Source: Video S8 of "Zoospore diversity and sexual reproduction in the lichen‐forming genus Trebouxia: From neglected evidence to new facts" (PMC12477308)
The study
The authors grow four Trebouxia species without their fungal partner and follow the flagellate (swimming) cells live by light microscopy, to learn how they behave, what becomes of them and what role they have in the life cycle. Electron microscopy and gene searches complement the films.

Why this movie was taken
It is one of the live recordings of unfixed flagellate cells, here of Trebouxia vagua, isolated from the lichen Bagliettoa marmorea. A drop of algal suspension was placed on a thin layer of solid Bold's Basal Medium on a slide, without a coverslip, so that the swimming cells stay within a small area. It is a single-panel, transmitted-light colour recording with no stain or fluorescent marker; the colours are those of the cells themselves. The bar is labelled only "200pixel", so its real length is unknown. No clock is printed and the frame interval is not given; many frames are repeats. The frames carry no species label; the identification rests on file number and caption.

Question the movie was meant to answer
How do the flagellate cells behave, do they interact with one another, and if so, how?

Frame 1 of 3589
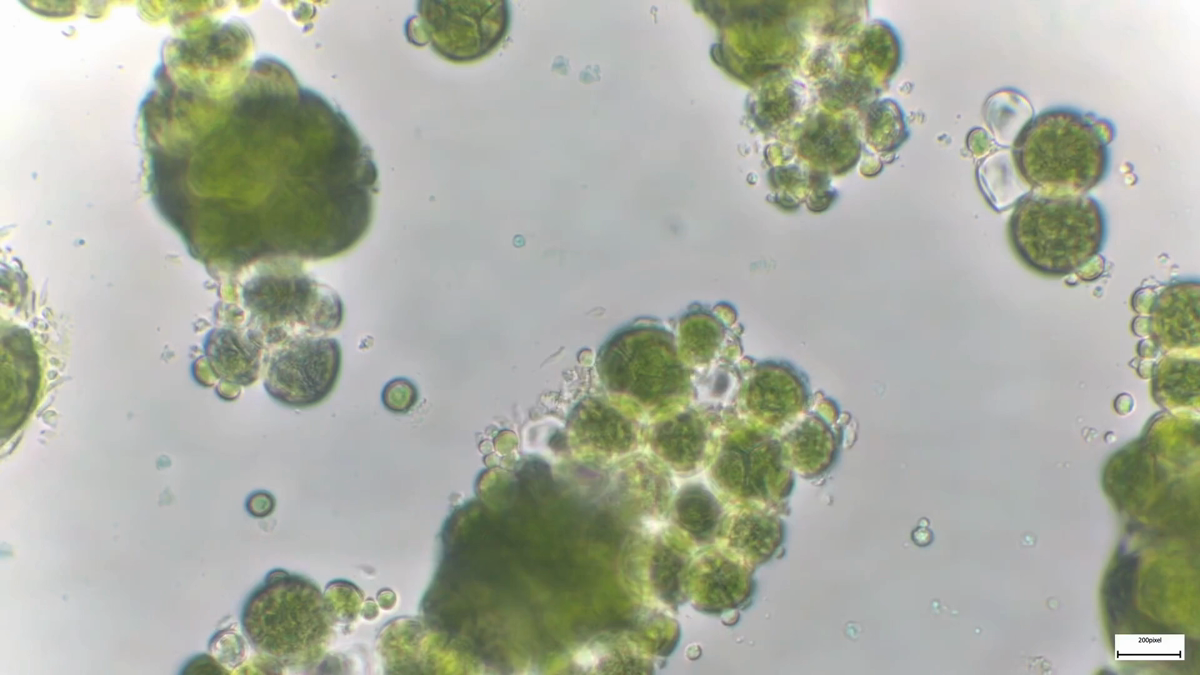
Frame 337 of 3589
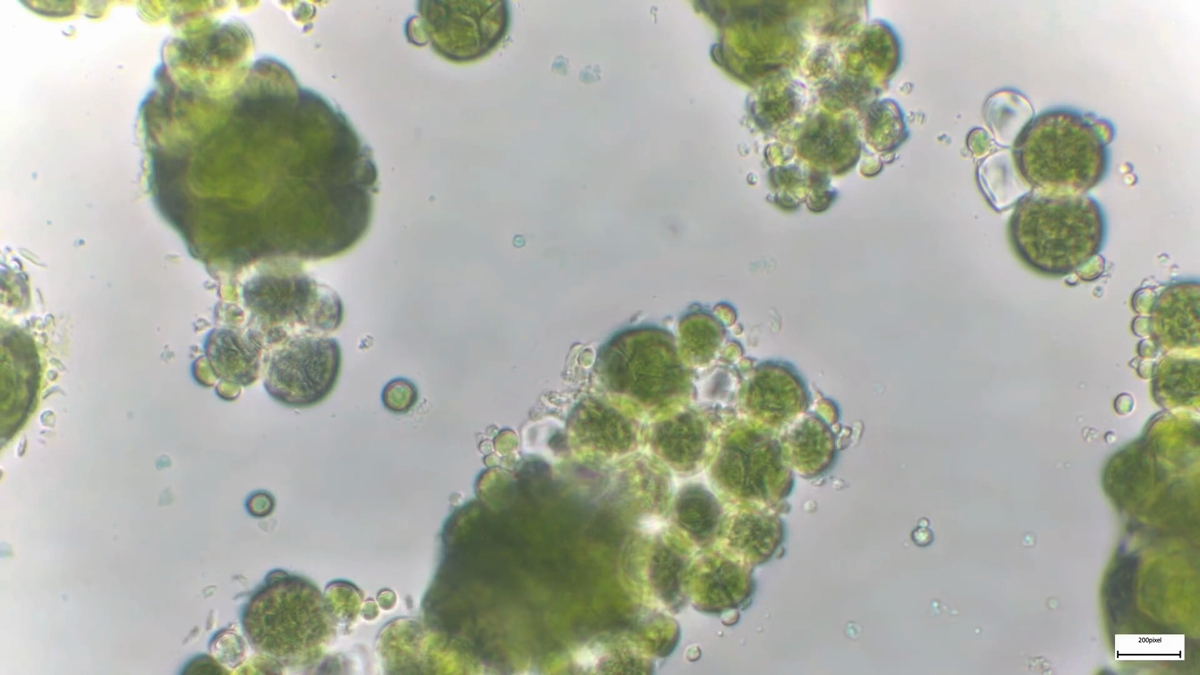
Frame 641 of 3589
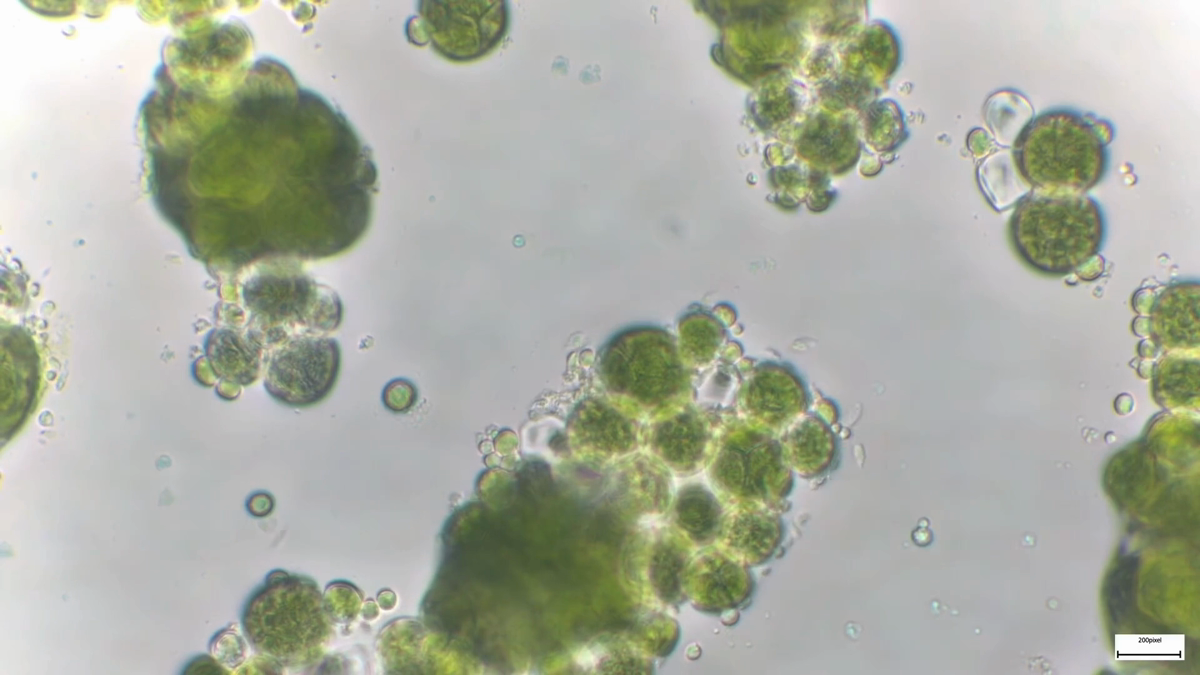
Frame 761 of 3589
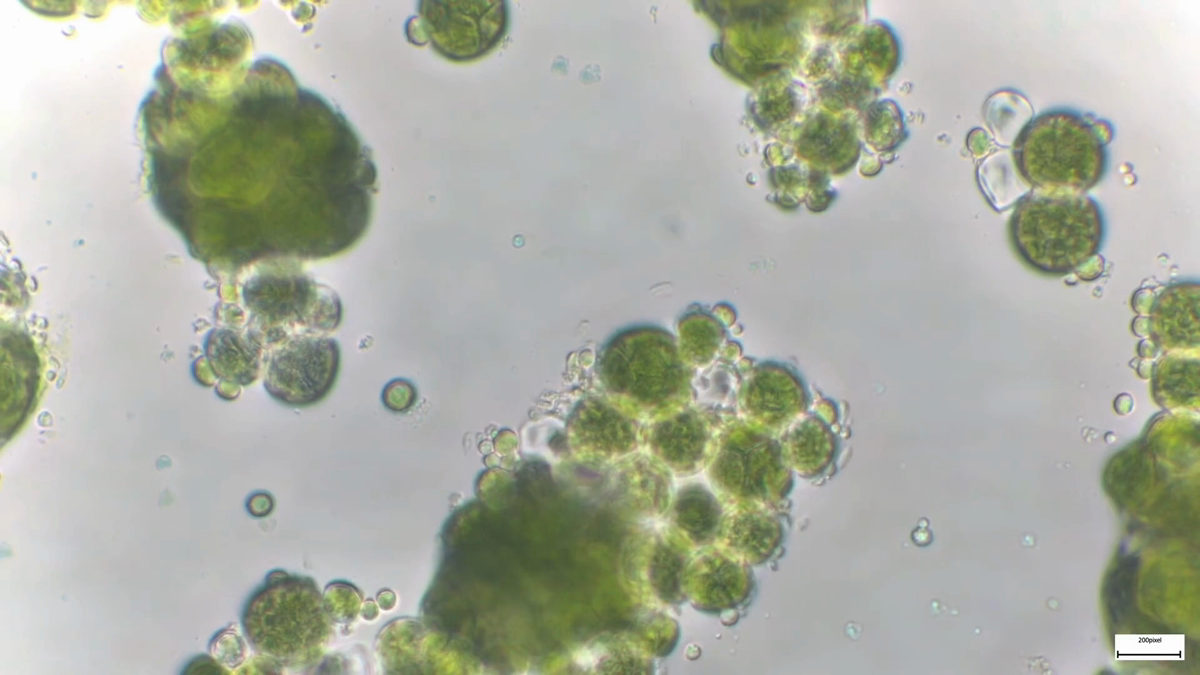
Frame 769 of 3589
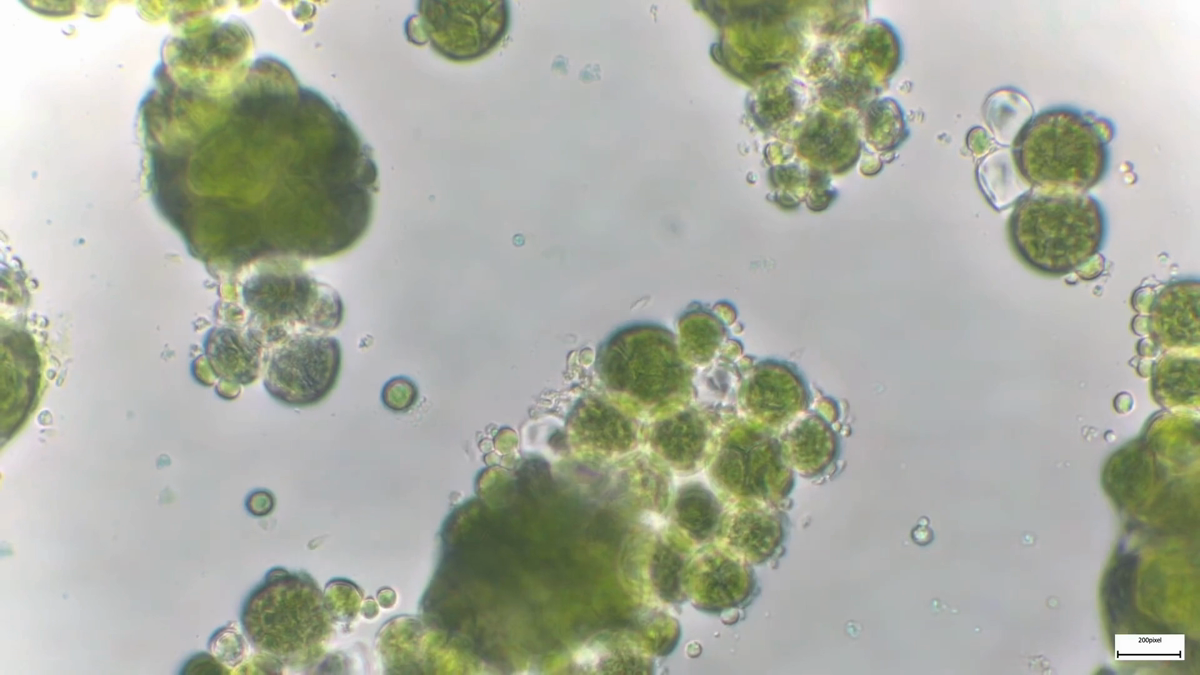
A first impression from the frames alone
Two flagellates join at one end and are replaced by one broad body: probable gamete fusion in T. vagua. Seen: two slender cells lie joined at one end, with their tapered tips pointing the same way (about 121-157). By 169 a single broad, grainy body occupies the place, and no partner is seen leaving. Known: T. angustilobata gametes in the same study make a similar bent, two-tipped figure when joined at their rear ends. Inference: this is the only encounter in the film that ends in one body; the others I could follow end in parting. Membranes, nuclei and flagella are not resolved, so one cell spreading over another remains possible.

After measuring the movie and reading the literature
Two swimming algal cells merge into one
In one encounter, two slender swimming cells of a lichen alga join, become one body about twice the size of a single swimmer, and round up without being seen to part; this is probably the gamete fusion for which the authors published the film.

Whether membranes, nuclei and flagella unite cannot be tested on this film; what follows is one encounter, seen in outline, at every sixth frame.

Beside the small walled cell on the left shoulder of the central clump, two swimming cells of Trebouxia vagua become one body. At file frames 73-85 one swimmer lies free above the walled cell and another slides towards it along the rim of the large green cell. They touch at about 91 and form a V. From 121 to 157 two bodies are joined at their right ends, both tapered ends to the left; the upper carries a rounded bulb at the join. The bulb collapses at 157-163, and from 169 a single broad, grainy cell lies over the walled cell.

The early sizes fit a merger. By my own unblinded outlines, the two bodies cover about 210 and 193 square pixels at frame 133, and the single body 382 at frame 175; swimmers have a median of 198 and a maximum of 250. Nothing is seen leaving. A swimmer appearing next to the body at 199 can be followed in from open medium since 151. The body stays to the end of the film and becomes nearly round.

Some measurements do not help. Visible area falls to 211-244, one swimmer's worth, while part of the body lies behind the walled cell, and rises again to 316. The final body is larger than two small settled cells should make if it were a sphere, so it has probably swollen or flattened.

Two comparisons support fusion. One other clump, on the right flank, holds together from about 241 to 613, yet by 661 its bulky body has gone. In Video S7, of T. angustilobata, a joined pair turns into one tapered cell and then a round one. Lasting union followed by rounding is a better sign than joined outlines.

The main rival is that one cell spread over another, or a partner stayed hidden behind the walled cell; I give it about one chance in eight.

The finding is not new. The caption of this film announces a plasmogamic event between T. vagua gametes. The authors give no position or time; I found no other fusion in the parts I checked, so this is probably their event. One detail differs: they state flagella in opposite directions, whereas here the tapered ends point the same way through 121-163. With flagella unseen, and one event only, I cannot say whether T. vagua also joins same-side. The rounding of the product within the film is a small addition to a published result.

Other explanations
(1) One cell spreads over another, or the partner is hidden behind the walled cell. For: the body is partly behind that cell at 271-2000, and its visible area falls to 211-244, about one swimmer. Against: at 175 one visible outline already has the summed area, no second outline separates later in the frames viewed, and the body at the end is again 316 px2. About 0.13.
(2) A single flagellate rounds up and swells, its partner having left between sampled frames. For: the final body, about 20 px across against 11-12 px for small settled cells, has more than double their volume if spherical, so swelling or flattening is likely; only every 6th frame was seen. Against: two bodies are visible up to 163, and double area is present at once. About 0.05.
(3) Compression or focus artefact. Against: the outline is stable over many frames. About 0.02.
A third cell joining would be a variant of fusion: a dark body slides along the rim at 91-115. The two-cell area at 133-175 speaks against it; the large final size does not.

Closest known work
Nearest, opened: PMC12477308, the source. Same: this film, reported as gamete fusion in T. vagua; its S7 and Fig. 6 show T. angustilobata fusing with flagella on the same side, then settling and rounding. Different: the stated orientation for S8, and the rounding of this product within the film is not separately described. That is all that is left as new.
PMC12835649, opened at passages: protocol paper by the same method, mentioning gamete fusion and T. vagua in general; no measurement of this event in the passages read.
Gazquez et al. 2024 on T. lynniae: known only as cited in the source; not found in the open search.

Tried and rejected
A radial circle fit of the final body ran into its neighbour (24 px diameter against about 20 by grid) and was not used; Hough circles inside large cells were spurious. A global swimmer threshold included halos (median 228 px2); against that value the body at 175 is 1.7 swimmers, not 1.9. A volume argument was dropped because body depth is unknown. Three-cell fusion could not be shown or excluded. A second fusion was sought on the right flank, at the left edge and in frames 751-853 of the central clump; none was found, but the rest of the film was not searched frame by frame. A check failed for lack of memory.

